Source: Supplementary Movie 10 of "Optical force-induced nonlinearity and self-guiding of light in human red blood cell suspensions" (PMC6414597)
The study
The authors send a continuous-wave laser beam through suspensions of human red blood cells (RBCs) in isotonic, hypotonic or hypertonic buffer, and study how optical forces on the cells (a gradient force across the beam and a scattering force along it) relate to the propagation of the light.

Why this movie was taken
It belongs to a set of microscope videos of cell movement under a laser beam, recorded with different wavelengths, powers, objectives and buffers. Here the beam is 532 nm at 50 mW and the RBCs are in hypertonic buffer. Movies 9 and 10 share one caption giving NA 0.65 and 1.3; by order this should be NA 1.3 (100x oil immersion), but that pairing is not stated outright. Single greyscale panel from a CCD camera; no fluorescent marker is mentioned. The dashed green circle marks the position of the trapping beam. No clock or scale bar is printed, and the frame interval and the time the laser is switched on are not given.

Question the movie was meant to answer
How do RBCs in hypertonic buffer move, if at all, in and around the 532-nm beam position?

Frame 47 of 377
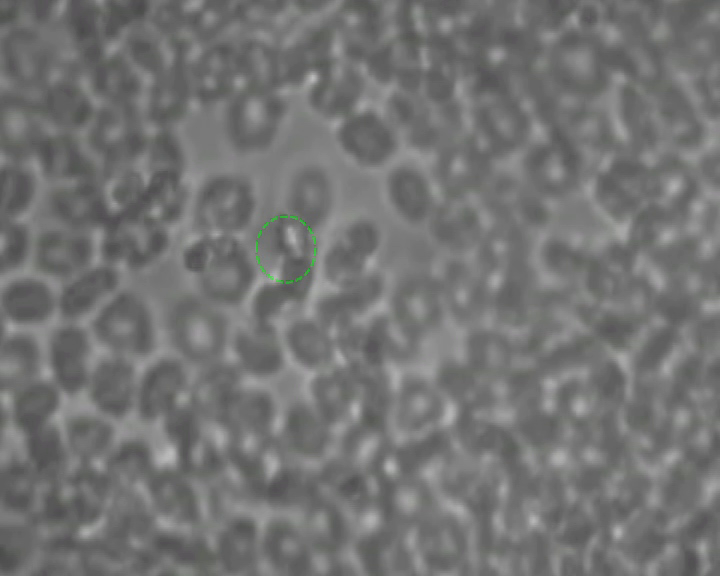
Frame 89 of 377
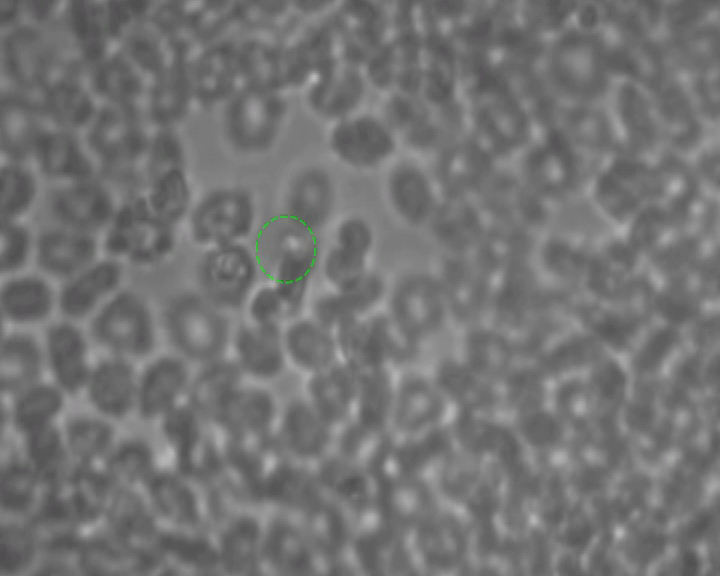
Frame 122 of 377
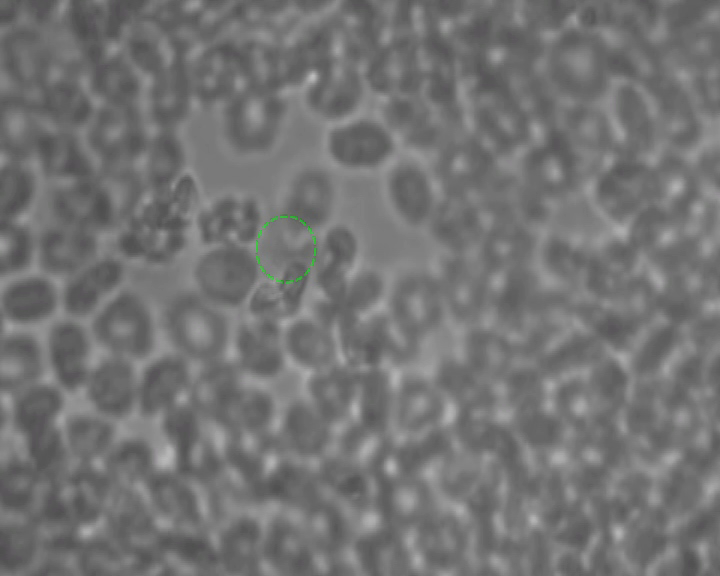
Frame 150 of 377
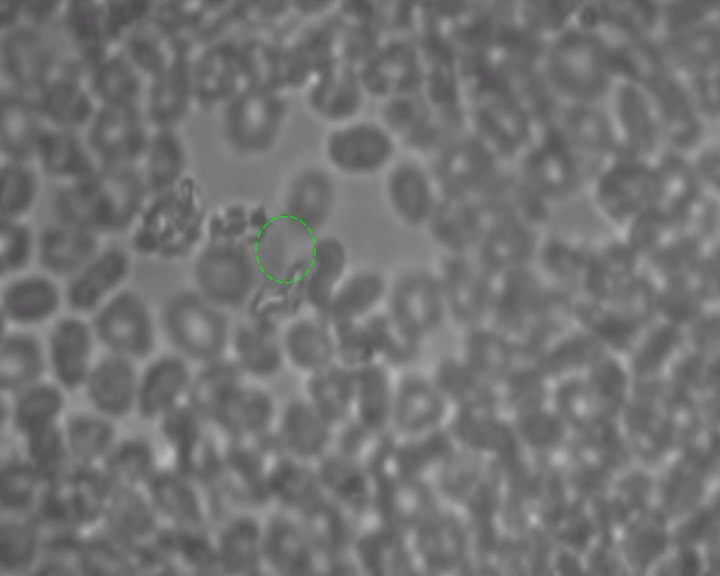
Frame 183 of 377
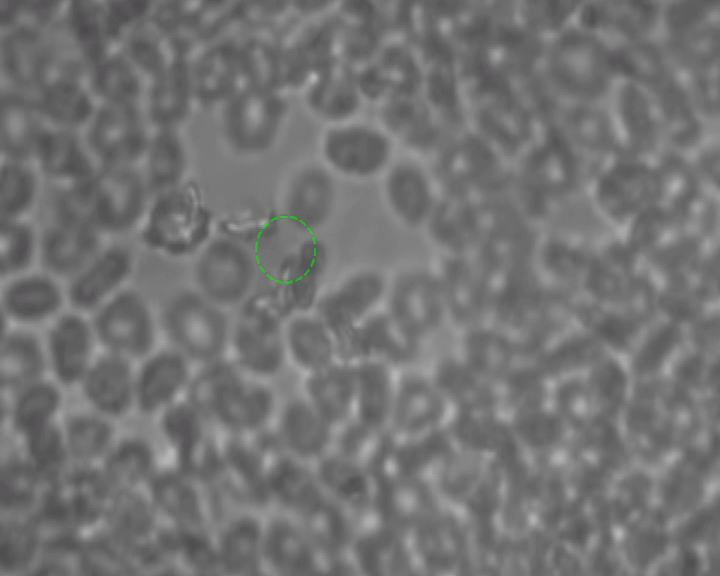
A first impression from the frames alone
Mobile cells often go from soft to sharp and textured, then fade: a possible one-way passage through the focal plane. Seen: the small folded cell, the cell above the disc and the trailing cluster begin soft-edged, become crisp with fine bright lines or knobs as they move, and then fade, while neighbouring discs stay soft. Inference: the resting layer may lie on one side of focus, with recruited cells leaving it, crossing focus and exiting on the other side. Sharpening would then be an early sign of lift-off, and some of the apparent crenation would be existing surface texture coming into focus. The notes treat loss of focus at the end but do not link it to the initial sharpening as one axial path.

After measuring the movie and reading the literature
Laser-moved blood cells probably cross the focal plane
In this movie 7 of 9 measured mobile red blood cells or clusters near a green laser turned from blurred to crisp, and 5 of those then faded away, most likely because the beam pushed them through the microscope's plane of focus.

The test that would settle this claim, a height measurement, cannot be made from these files. What follows is what the images allow.

A green laser draws red blood cells out of a crowded resting layer. Of nine mobile cells or clusters that I measured, seven became clearly sharper than their stationary neighbours. Five of them (A-E) then fell to or below the static level, two to about half of it. One more faded in part, one stayed sharp, and two moved without sharpening. Stationary cells did not change, and there was no real drift; codec blur matters only before about frame 40. The sequence is therefore real and frequent, but not universal.

For the five, passage through the plane of focus is the best explanation, at about 75%. The clearest support is in Movie 9, at larger cell scale. All four cells measured there turned from dark to bright in the centre, and two of the four ran the whole course to near background. The best one is a soft dark disc, crisp and knobbed at frame 52, a bright spot at frame 62, and gone by frame 71. Sign reversal across focus is established for transparent objects. The other two Movie 9 cells are incomplete. In Movie 10 itself the sign change is small.

The main rival is tipping on edge, which is known for trapped red cells and visible in B and E. Tipping alone does not fit A, B and C: sharpness and elongation are weakly related, and B sharpens before it becomes a bar. D and E were not tested.

The other movies mostly fit. In Movie 4 the layer is already sharp and knobbed, and the one tracked cell skips the soft stage. Movie 8 shows no rise, and the score can detect an inserted cell. Movie 7, at 960 nm, does rise and fall near the beam, so the effect is not unique to green light; the driving force is inferred.

That some knobs existed before is plausible, since Fig. 1c draws such cells spiky, but it was not tested here.

The authors already report that cells are pushed out of the observation plane. What is left is the initial sharpening and the linking of the two halves. This completes a known event. Image scale also suggests that the caption's NA order for Movies 9 and 10 is reversed.

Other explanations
1. Tipping on edge without crossing focus (15%). For: B and E become bars; Movie 4's cell brightens as it narrows; flat-to-folded rotation is known (PMC9867239). Against: weak elongation-sharpness correlation in A-C, and B sharpens before it elongates; Movie 9 a reverses contrast while still round. D and E were not tested for elongation.
2. New crenation or photodamage as main cause (5%). For: knobs appear during motion, and no Movie 10 cell was seen in focus beforehand. Against: knobbed cells at frame 1 of Movie 4; fading unexplained. Fig. S4 reports no damage, but in hypotonic buffer.
3. Rise to focus, then return to the starting side (5%). Against: C and E end at 0.5 of static fine contrast with low coarse contrast; Movie 9 a and b reverse sign before vanishing. Not excluded for A, B, D.
4. Codec, drift or refocus (under 1%). Static sharpness is flat after f40 and cells peak at different times.

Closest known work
Nearest: PMC6414597, the source (opened): same cells and beam, reports the push out of the plane. Left as new: only the initial sharpening and its reading as one focal passage. PMC9867239 (opened, passages): modelled RBC in tweezers, scattering push and flat-to-folded turn; 1064 nm, healthy discs, no focus crossing in images. PMC3928359 (opened, passages): sign change of phase objects across focus; beads, microtubules, bacteria, no trapping. PMC6161620 (search result only): quantitative phase imaging of RBCs in planar waveguide trapping. PMC9391334 (search result only): self-arranged RBC waveguides.

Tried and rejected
Drift, duplicates, brightness and codec blur checked. A near-beam score rose and fell in Movie 10 (0.003, 0.070 at f164, 0.006 at f275) and not in Movie 8 (0.016-0.028). Repeat on Movie 8: near/far 0.96 falling to 0.85, no rise; injecting a Movie 10 cell scaled to Movie 8's contrast raised the 99th-percentile score from 1.37 to 1.84, so the absence counts. Movie 7 rose from 1.04 to 1.36 and fell to 0.92: against a purely 532-nm effect. First Movie 9 track of cell a was inaccurate and redone. 'Every cell sharpens' rejected: H and I. Cells were hand-picked, not blind. Searches (19, 20, 22-25, 28, 29, 31) found no paper with this sequence.

